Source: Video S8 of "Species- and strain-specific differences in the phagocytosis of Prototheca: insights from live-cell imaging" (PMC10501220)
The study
The authors mix macrophages with Prototheca, colourless non-photosynthetic algae that can infect cattle and humans, and use live-cell imaging to follow how the two interact over time. They compare algal species and isolates, and different macrophage types.

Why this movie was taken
It belongs to a set using a cathepsin L dye to follow late phagosome maturation. It shows J774A.1 cells, a mouse macrophage line, activated with PMA and challenged with unopsonized P. bovis strain HP41, an environmental isolate from a cow's feeder in Poland, at three algal cells per macrophage. Red is Magic Red cathepsin L (CtsL), a dye activated by cathepsin L, a late phagosomal protease. The grey image appears to be transmitted light. Single panel, ×20 objective, one image every 30 s for 1 h at 37°C; the printed clock runs from 00:00:00 to 01:00:00. Scale bar 20 µm.

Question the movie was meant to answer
How do the macrophages and algal cells interact over the hour, and does the cathepsin L signal change, and if so where and when?

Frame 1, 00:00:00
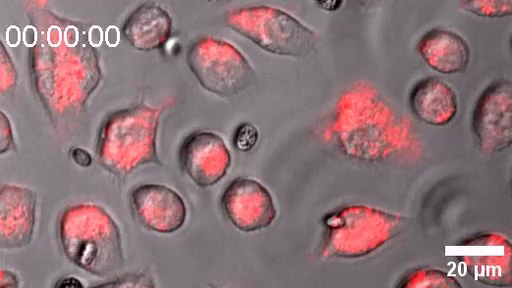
Macrophages clear microbes by binding them through surface receptors, wrapping them in actin-driven membrane and sealing them into a phagosome, which then acidifies and fuses with lysosomes to gain proteases such as cathepsin L. Because these P. bovis cells are unopsonized, J774A.1 cells must recognise the algal wall directly, without antibody or complement. PMA, a protein kinase C activator, primes them. Magic Red becomes fluorescent when cathepsin L cleaves it, so a phagosome that acquires active protease should gain signal around or within the alga. The experiment tests whether uptake occurs and whether this maturation follows.

At the start, the macrophages already hold active cathepsin L in dense cytoplasmic pools, often massed to one side of the cell, with dimmer areas that are probably nuclei. This is most likely their resting lysosomal store, so total brightness alone will not report phagosome maturation. Some macrophages are spread with thin processes, while others are rounded. Several algae are still free, including a granular one lying just beside a round macrophage but separated from it by a narrow gap. Two other macrophages, one with a tapered tail, carry refractile bodies within or against them, possibly algae already captured; neither body shows a clear cathepsin L rim.

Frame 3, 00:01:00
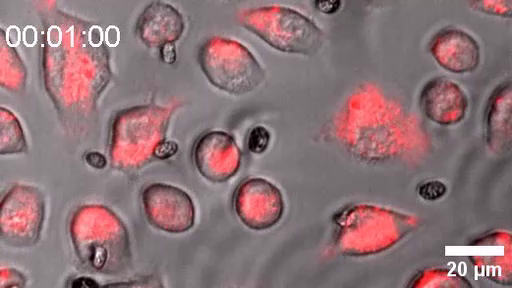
Algae are still settling onto the macrophages, and the first stage of the encounter, physical contact, is now under way. *Prototheca* has no flagella, so sinking and fluid movement probably bring these cells in. One alga appears against the flank of the angular macrophage by 00:00:30 and is still there at 00:01:00. Another sits at the lower edge of a round macrophage, where only a bright, out-of-focus body was visible at the start. A third comes into focus in open space, where a blurred ring had been, and touches no macrophage.

Remaining in place for 30 s suggests the two contacting algae are held, perhaps by receptors binding wall sugars, but neither is visibly enclosed, so this is contact rather than uptake. The granular alga beside the round macrophage remains separated by a gap. No cathepsin L rim forms around any newly contacted alga, as expected before a phagosome has sealed and fused with lysosomes.

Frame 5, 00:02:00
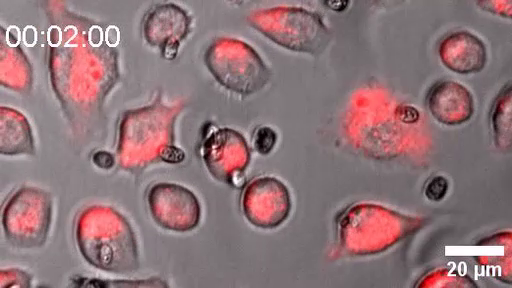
Algae are accumulating on macrophages faster than they are being taken in. At least one refractile body, probably a small clump of algae, lands on the side of the central round macrophage by 00:01:30, and another reaches its lower edge by 00:02:00. Another alga comes to lie over the broadly spread macrophage. Arrival within one 30 s interval suggests settling from above, so overlap with a macrophage is not yet evidence of ingestion.

The macrophage at the top is the best candidate for early engulfment. Its alga, which stuck out from the edge, moves about 2 µm closer to the cell body over the minute, probably because actin is advancing membrane around it or pulling it inward. By contrast, the isolated alga in open space turns on its axis, so it is not firmly anchored.

Cathepsin L activity stays in its existing pools. The central macrophage keeps its pool mainly away from the clump, and no alga has gained a clear rim, so maturation has not been detected.

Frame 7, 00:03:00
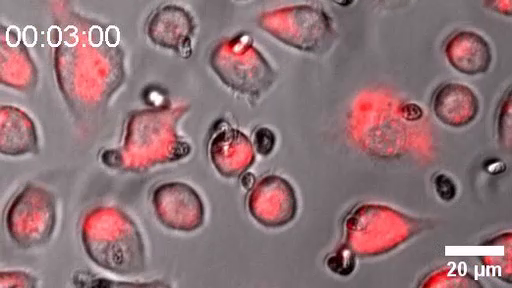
The angular macrophage now gives the best evidence of active capture. The alga beside it, separated by a narrow gap at 00:02:00, is against the cell by 00:03:00, and the macrophage outline runs smoothly onto the alga, probably as membrane starts a phagocytic cup. Actin would normally drive such a cup, but nothing here reports it, and in other work J774 cells still internalised *P. zopfii* genotype II, now *P. bovis*, after cytochalasin D (PMC6971270). On its opposite flank, cytoplasm with cathepsin L activity now overlaps more of the bound alga, which could mean advancing membrane or simply cell lying above or below it.

The top macrophage no longer looks like the leading candidate: its alga slides or pivots about 4 µm along the edge and still protrudes, so it appears tethered rather than enclosed. The central macrophage and the granular alga have nearly closed their gap.

New algae keep arriving: a bright one near the angular macrophage, another on the top macrophage's neighbour, and two on the tapered cell, one at 00:02:30 and a refractile clump by 00:03:00. No alga has a distinct cathepsin L rim, so binding still outpaces detectable maturation.

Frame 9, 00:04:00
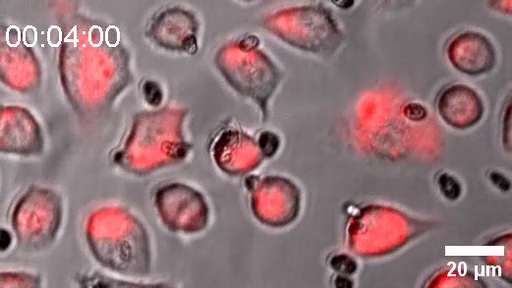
Capture is moving from binding to engulfment, most clearly in the angular macrophage. Its two bound algae are being taken up on opposite flanks: one now lies mostly within the cell outline, overlapped by cytoplasm with cathepsin L activity, while the other protrudes much less as the cell corner extends around it. Progress over a minute fits actin-driven cups closing around both, though sealing cannot be confirmed.

The central macrophage bulges toward the granular alga until they touch, suggesting active reaching. The clump on its other side now lies largely within the outline, and the cathepsin L pool sits away from it, probably displaced by its bulk. The top macrophage's alga, which seemed merely tethered, also sits deeper in the edge.

A neighbouring macrophage with an alga at one end draws its opposite ruffled edge into a tail, perhaps polarising. Cathepsin L shows overlap but no distinct rim around any alga, so uptake is still ahead of detectable maturation.

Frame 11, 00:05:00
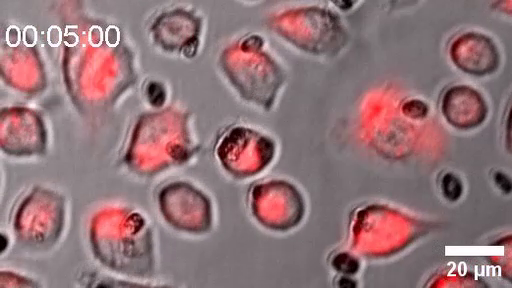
Engulfment now advances quickly. The central macrophage takes the granular alga from edge contact to within its outline in one minute: by 00:04:30 its margin has spread around about half the alga, and by 00:05:00 the cell edge runs smoothly over it. This fits a phagocytic cup closing, probably with receptors engaging the algal wall directly. The ruffles over its opposite side also subside, perhaps as membrane is drawn into uptake. The round macrophage below similarly draws in the small alga that lay between the two cells.

The bright body on the tapered macrophage's upper edge loses contrast but stays at the margin, so its uptake is not shown. The top macrophage's alga still protrudes. A new alga lands by 00:04:30 on the flank of the large macrophage beside the oval cell, right against its cathepsin L pool. The neighbouring macrophage retracts its tail, weakening the idea of stable polarisation.

In the central macrophage, cathepsin L activity is squeezed into a wedge between its two cargoes, without a rim around either. Uptake therefore precedes detectable delivery of active protease.

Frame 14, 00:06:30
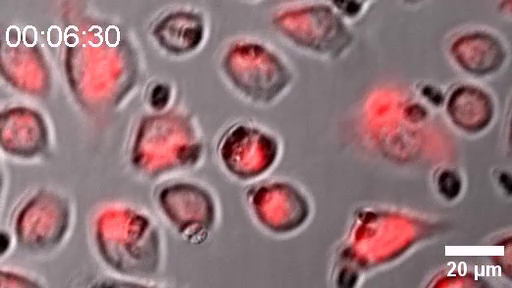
Macrophages complete three more visible uptakes within about 90 s. The top macrophage's alga, which hung from its edge at 00:05:00, is mostly inside by 00:06:00, and by 00:06:30 the cell margin runs smoothly past it. Its neighbour draws in the alga at one end along a similar course, while its opposite corner becomes blunter. The large macrophage beside the oval cell brings the alga on its flank into its cathepsin L-rich half. This fits phagocytic cups closing, with cell shape remodelled during ingestion, though membrane sealing cannot be seen.

The tapered macrophage extends a corner over the nearer of two adjoining algae, leaving the farther one exposed, and a body still protrudes from its upper edge. Dark material also projects farther from the angular macrophage's flank, so that uptake is incomplete or another alga is involved.

Fresh bodies settle beside the round cell next to the spread macrophage and on the oval cell. The neighbour's alga enters beside an existing cathepsin L pool, as does the large macrophage's, so their overlap does not yet demonstrate phagosome maturation.

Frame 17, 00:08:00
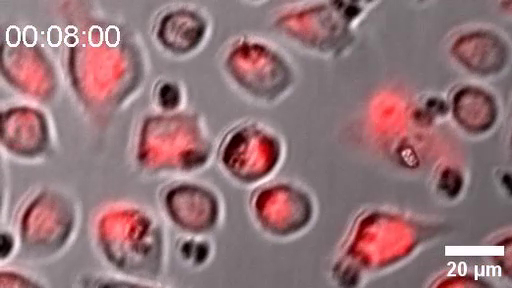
Some macrophages consolidate their captures, while weak contacts fail. The clump at the edge of the oval cell drops away by 00:07:00 and lies as separate dark bodies beyond a clear gap, and the cell margin rounds off where it had been. It was probably only resting there, without enough receptor engagement to start a cup.

The tapered macrophage no longer shows a body standing out from its upper edge by 00:07:30, which is consistent with uptake, and it keeps stretching toward its two adjoining algae. The angular macrophage extends its flank further around its dark cargo. The top macrophage and its neighbour look rounder, but the focus is sliding steadily away from the cells, so softened margins and lost ruffles cannot be read as cell behaviour here.

The spread macrophage's cathepsin L-containing cytoplasm now overlaps a nearby alga, and a new one appears over it at 00:08:00. No distinct new cathepsin L rim is visible, although a thin rim would be hard to resolve in this blur.

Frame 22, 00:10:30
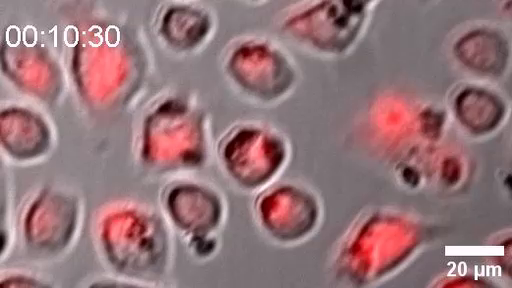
Capture spreads to more macrophages, and engulfment is again quick. The squarish macrophage beside the central one meets a free alga at its upper margin by 00:08:30, rises around it by 00:09:00, and by 00:09:30 holds it largely within a dome of its own outline. Contact to near-enclosure in about a minute fits an actin-driven cup, without opsonins.

The tapered macrophage now covers much of both adjoining algae, and the macrophage at the upper edge broadens as algae move in from its margin. The spread macrophage draws one alga about 4 µm inward while its thin cytoplasm wraps it, and pulls another away from a round neighbour.

The oval cell regains contact with its lost clump by 00:10:00, so that failed contact was not final.

Cathepsin L activity now surrounds and overlaps the spread macrophage's alga, the strongest maturation candidate yet, though pre-existing lysosomes lying around or over the alga could look the same.

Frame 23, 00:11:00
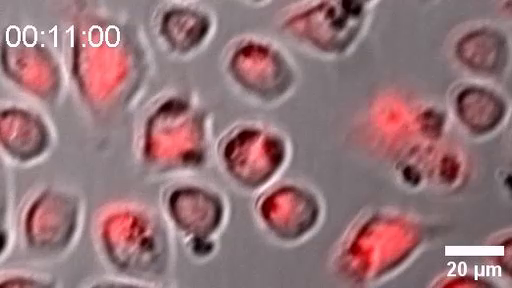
The oval cell now holds its recovered clump more firmly. Its lower end narrows toward the algae, and the clump, which angled out to one side at 00:10:30, lies more compactly beneath it at 00:11:00. This could be membrane gripping and pulling the algae into line, though a loosely tethered clump could also simply swing. The clump still protrudes almost entirely, so this is attachment, perhaps an early cup, and not uptake.

The squarish macrophage keeps its newly captured alga in the dome, and its shoulder slopes into it, as expected if the cell margin is settling around enclosed cargo. Its brightest cathepsin L pool lies below the alga, with a dimmer band between them that may be the nucleus. The central macrophage likewise keeps its cathepsin L wedge between its cargoes. Around the spread macrophage's alga the signal is essentially unchanged. The cells are now so far out of focus that the absence of rims says little about whether protease has arrived.

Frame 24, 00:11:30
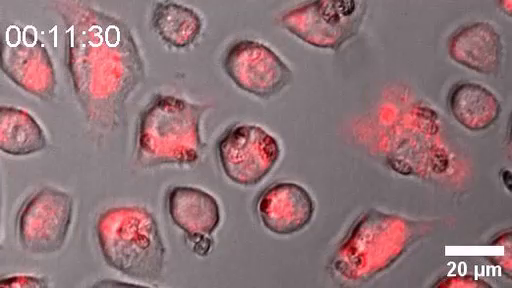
The macrophages probably changed little in these 30 s, but a focus shift sharpens every cell at once and shows what had happened to the captured algae. The top macrophage gives the clearest case. It was nearly free of cathepsin L activity when it drew in its alga, and now active protease is concentrated at that cargo while the rest of the cell stays dim. Some minutes after uptake, this fits lysosomes reaching and perhaps fusing with the phagosome; the onset was lost in the blur. The large macrophage beside the oval cell likewise shows two algae outlined by cathepsin L.

The squarish macrophage has cargo in its dome and at both lower corners. A smooth, dim oval between the dome and the main pool is probably the nucleus, and signal also lies over or against the dome alga. In the central macrophage, cathepsin L activity closely borders and overlaps the cargo on one flank, with weaker signal among the bodies opposite.

The oval cell tapers to a neck gripping rounded algae that remain outside. The spread macrophage's thin, cathepsin L-containing cytoplasm reaches around its algae, still without a distinct continuous rim.

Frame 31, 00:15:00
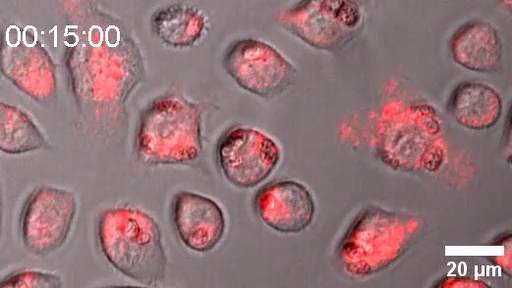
The oval cell completes the best-resolved uptake so far, and active protease then gathers at its new cargo. Some cathepsin L lies at the neck by 00:12:00 while the algae still protrude. The clump is drawn mostly into the cell tip by 00:12:30, and a smooth margin passes around it by 00:13:00. After long tethering, this fast step fits a phagocytic cup closing, and the neck becomes a rounded end.

Cathepsin L signal at the cargo then climbs by about 60% between 00:13:30 and 00:15:00, while the far end of the cell dims slightly. Protease-containing lysosomes therefore reach this cargo within about two minutes of apparent enclosure, although lysosomes crowded nearby but not yet fused could look similar. The top macrophage repeats the pattern: its signal condenses onto the engulfed alga as an oval about 9 by 5 µm, and the rest of the cell is almost dark. Both cells were dim beforehand, so older lysosomes are less of a confounder here.

The spread macrophage's signal breaks into granules and partly outlines its algae, though focus contributes to that sharpness. The tapered macrophage retracts its tail, leaving a cathepsin L-rich knob, while cathepsin L activity now lies against its algae.

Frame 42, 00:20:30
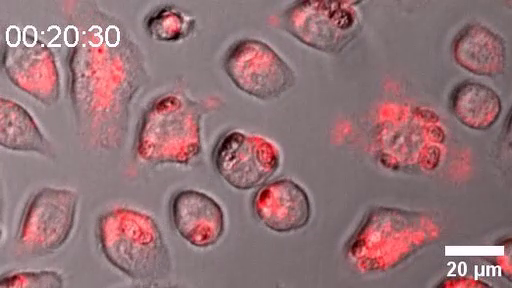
A macrophage that had ingested an alga now collapses. The top macrophage, whose cargo had filled with cathepsin L signal, develops bright refractile contents from about 00:17:00 and contracts abruptly between 00:18:30 and 00:19:30 into a compact body. The cathepsin L-positive cargo stays inside it, at its centre. This looks like early death rather than algal escape, since no alga is released; uptake comes first, but one cell cannot show that it was the cause.

Elsewhere phagosome maturation becomes convincing, because cathepsin L activity takes the shape of the cargo rather than merely lying beside it. In the central macrophage, signal closes around the cargo on one flank by 00:20:30, while the bodies opposite stay much dimmer. Both share one cytoplasm, so their phagosomes may mature independently.

The squarish macrophage's algae gain clearer rims in its dome and lower corners, and the oval cell keeps a compact bright compartment around its clump, supporting fusion over mere lysosome recruitment. Rims around the spread macrophage's algae sharpen as its peripheral signal condenses into patches, perhaps through lysosome redistribution. The tapered macrophage re-extends its cathepsin L-rich end.

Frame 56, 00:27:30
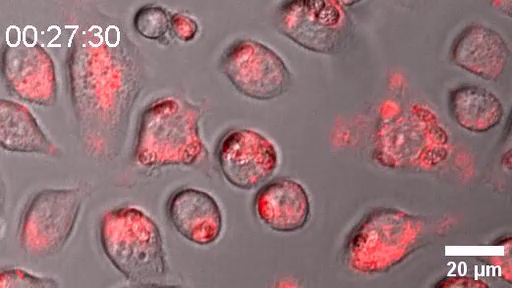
The collapsed top macrophage comes apart without releasing its alga. By 00:23:00 it is a pale, smooth sphere without cathepsin L, probably a large membrane bleb, beside a small cathepsin L-rich remnant, and both persist. The remnant's bright body matches the ingested alga in size and continues directly from its phagosome, so the dead cell probably still encloses it. This looks like death after ingestion; in other work *P. zopfii* genotype II, now *P. bovis*, caused apoptosis in J774 cells, but over hours (PMC6971270), so the link is a guess.

In the central macrophage, cathepsin L activity spreads to the cargo that had stayed dimmer. Signal there roughly doubles between 00:22:30 and 00:25:30, as the brighter cargo opposite loses about a third and the cell's contents shift. This could be a slower phagosome gaining protease, but lysosomes redistributed from one side to the other would look the same.

The spread, squarish and oval macrophages keep their algal rims, so these compartments are stable, and no captured alga is visibly expelled. The tapered macrophage draws its cathepsin L-rich end back toward the body, leaving a thin trailing process.

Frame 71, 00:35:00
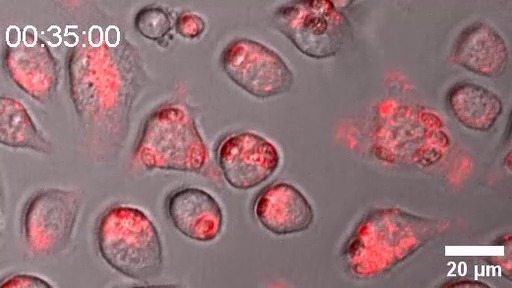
The macrophages are now mostly retaining mature phagosomes and reorganising around them. In the squarish macrophage, cathepsin L activity thins between the two lower algae while the rims around all three cargoes stay distinct, as if lysosomes have been drawn toward or fused with these compartments. The cell becomes more triangular, with cargo at each corner, and from about 00:29:00 extends a thin, cathepsin L-containing process toward the central macrophage, probably ordinary spreading.

The central macrophage keeps active protease around both cargoes, packed into one half of the cell and leaving a clear area that is probably the nucleus. Persistence through this rearrangement favours protease having reached the slower cargo too, without excluding lysosomes packed around it.

The ovoid neighbour of the dead cell shows a rounded, cathepsin L-bordered compartment at one end, clear by 00:32:30. It lies at the end where this cell drew in an alga by 00:06:30, so it is probably that alga in a mature phagosome rather than an empty vacuole. The oval and spread macrophages retain their rims, and no algae are visibly expelled. Rims show protease delivery, not algal killing. The dead cell's remnants persist.

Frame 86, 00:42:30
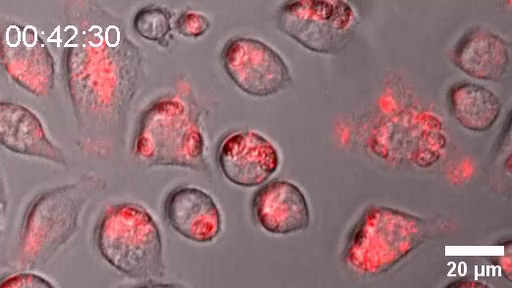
The macrophages keep their algae in cathepsin L-active phagosomes while moving freely, so the compartments look stable. The squarish macrophage still pushes its thin process toward the central macrophage until about 00:39:00, then withdraws it by 00:41:00. As that corner retracts, the alga inside moves up along the cell's flank with its rim intact, which suggests that it is enclosed and carried with the cytoplasm. The process was therefore a transient protrusion rather than lasting spreading.

The central macrophage holds active protease around both cargoes, with its other half still largely clear. The spread macrophage keeps its rims while cathepsin L in its thin outlying cytoplasm gathers into compact patches, probably as lysosomes cluster. A macrophage at the lower left stretches into a spindle, apparently without visible algae, so such shape change does not require cargo.

No alga visibly escapes, shrinks or breaks up: protease has arrived, but there is still no sign of digestion.

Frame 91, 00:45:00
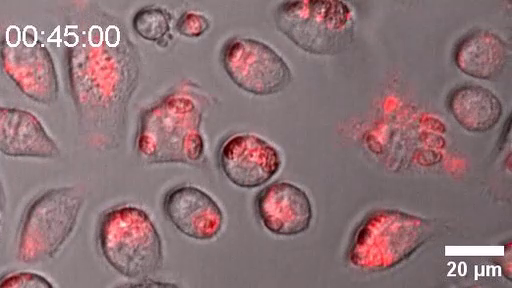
The macrophages keep their algae in protease-active phagosomes, and one visibly carries its cargo around the cell. In the round macrophage below the central one, the cathepsin L-bordered alga that sat on one flank has moved along the margin toward the lower edge since the late 30-minute range, staying inside the outline. This fits a phagosome moving with the cytoplasm or the cell turning as a whole.

At 00:43:00 cathepsin L signal drops by about 10 to 20% in nearly every macrophage between two images, with no change in the background. A simultaneous step in unrelated cells points to focus or acquisition, not to protease loss. The spread macrophage's thin outlying patches fade most in that same image, as flat cytoplasm near the edge of focus would. Their fading is therefore no evidence that lysosomes dispersed, although the patch beyond the stacked algae also dims a little further and lies closer to them. The tapered macrophage's faint tail signal disappears with the same step while its body outline barely changes, so withdrawal is uncertain.

The spindle-shaped macrophage shortens and broadens. The squarish, central, oval and spread macrophages retain their rims, and the algae show no visible escape or breakdown.

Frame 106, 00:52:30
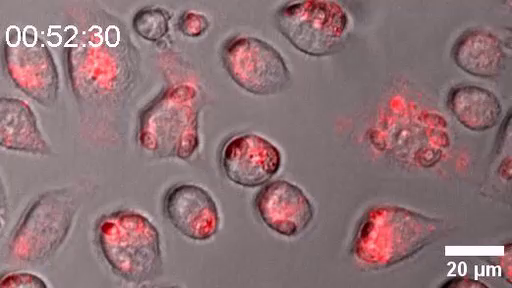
The macrophages continue to sort active cathepsin L around retained cargo. In the large macrophage beside the oval cell, which has held cathepsin L-outlined algae since at least 00:11:30, a dark rounded compartment becomes clear at the margin by 00:49:00 as the broad pool condenses around it. By 00:52:30 several rounded bodies are outlined there, while the opposite half stays dimmer. Cargo rotating into view or moving within the cell explains this as well as fresh lysosome fusion would. The round macrophage below the central one keeps its transported, cathepsin L-bordered alga at its lower edge.

The squarish macrophage repeatedly pushes thin, cathepsin L-containing cytoplasm toward the dead cell's remnants, reaching farthest at 00:52:30; it may be sensing debris or simply spreading. Its three rims remain visible, but signal at its two lower algae declines by roughly a fifth to a third after 00:45:00 while the oval cell's compartment stays bright. That makes general dye fading unlikely; protease may be redistributing within this cell, or the algae may be shifting in depth.

The spread macrophage's stacked algae shift apart with their rims intact, consistent with transport inside the cell. No captured alga visibly escapes or breaks down.

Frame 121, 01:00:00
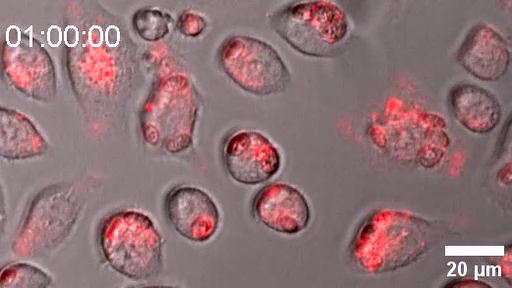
The macrophages end the hour holding their algae in cathepsin L-active phagosomes, and the squarish one now handles the dead cell's debris. Its process narrows and reaches the small bleb beneath the pale sphere by about 00:56:00. The bleb is no longer beneath the sphere by 00:57:00, and by 00:58:30 small round bodies lie alongside the process, a few micrometres from where it hung. The macrophage has probably pulled this fragment away, which favours contact with apoptotic-type debris over simple spreading, though ingestion is not resolved. The cathepsin L-rich remnant that probably holds the alga is left untouched.

Cathepsin L activity grows in this process and in a compact spot on the cell's flank, probably clustered lysosomes, while signal at the two lower algae has fallen by about half since 00:45:00. Their outlines stay intact, so lysosomes may be redistributing, or the algae may be moving in depth.

The central macrophage's slower cargo finishes with a clear rim, strengthening the case that both phagosomes matured. In the large macrophage beside the oval cell, the dark compartment loses its outline from about 00:56:00 as the cell rounds up and protease packs along one side; rotation explains this as well as digestion would.

No alga visibly escapes or breaks down: protease delivery is supported within the hour, killing is not.

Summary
J774A.1 macrophages captured unopsonized *P. bovis* without added antibody or complement, probably through receptors that bind the algal wall, and then delivered cathepsin L activity to the cargo. At 00:00:00 that activity lay in existing lysosomal pools. Engulfment ran quickly once it began: the central macrophage enclosed its granular alga between 00:04:00 and 00:05:00, the top macrophage drew its alga in by 00:06:30, and the angular (later squarish) one nearly enclosed another between 00:08:30 and 00:09:30. The oval cell tethered a clump, lost it, regained it by 00:10:00 and drew it in by 00:13:00.

Signal was already concentrated at the top macrophage's alga when focus returned at 00:11:30, and it gathered at the oval cell's clump between 00:13:30 and 00:15:00. Rims were convincing in several cells by 00:20:30, and most persisted as macrophages changed shape and moved their cargo. The top macrophage contracted between 00:18:30 and 00:19:30 and probably died with its alga still enclosed. No captured alga visibly escaped or broke down.

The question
The macrophages bind, engulf and retain the algae, and cathepsin L activity concentrates at the cargo. The movie answers this clearly for uptake and largely for maturation. The oval and top macrophages are the best tests, because both were dim before uptake. In the oval cell, signal at the clump rose about 60% between 00:13:30 and 00:15:00 and kept rising, while the far end of the cell dimmed; in the top cell it condensed onto the alga. Free algae show no signal of their own. Most cells changed little in overall signal between 00:11:30 and 00:42:30, so redistribution explains much of the change, with a local gain in the oval cell. Focus drifted away until 00:11:00, hiding the onset in cells that fed early, and a brightness step at 00:43:00 affects nearly all cells, so the fading then is not biological. Membrane sealing, actin and algal killing are not reported.

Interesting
1. The top macrophage collapsed about 12 minutes after visible uptake, with cathepsin L at its alga, and the remnant probably still holds that alga. The squarish macrophage, itself loaded with algae, later reached a small bleb from this cell and probably pulled it away (about 00:56:00–00:58:30). I am confident of the order uptake, protease, collapse, but not of cause. *P. zopfii* genotype II, now *P. bovis*, induces apoptosis in J774 cells over hours (PMC6971270), slower than this. Test with annexin V, a membrane-integrity dye and alga-free controls.

2. The central macrophage's two cargoes brightened at different times (by 00:20:30, and mainly 00:22:30–00:25:30). Phagosomes may mature independently, but the first cargo dimmed as the second brightened, so lysosomes may simply have moved. Confidence is low to moderate. Test with a membrane-sealing reporter, LAMP1 and a pH dye, in 3D.

3. Algae in cathepsin L-active phagosomes kept their outlines to 01:00:00. The wall may resist proteases, or an hour may be too short. Test with viability dyes, longer imaging and regrowth after macrophage lysis.

4. Uptake looks like phagocytic cups, yet J774 cells reportedly still internalised this alga after cytochalasin D (PMC6971270). Test with an actin reporter and inhibitors in this assay.

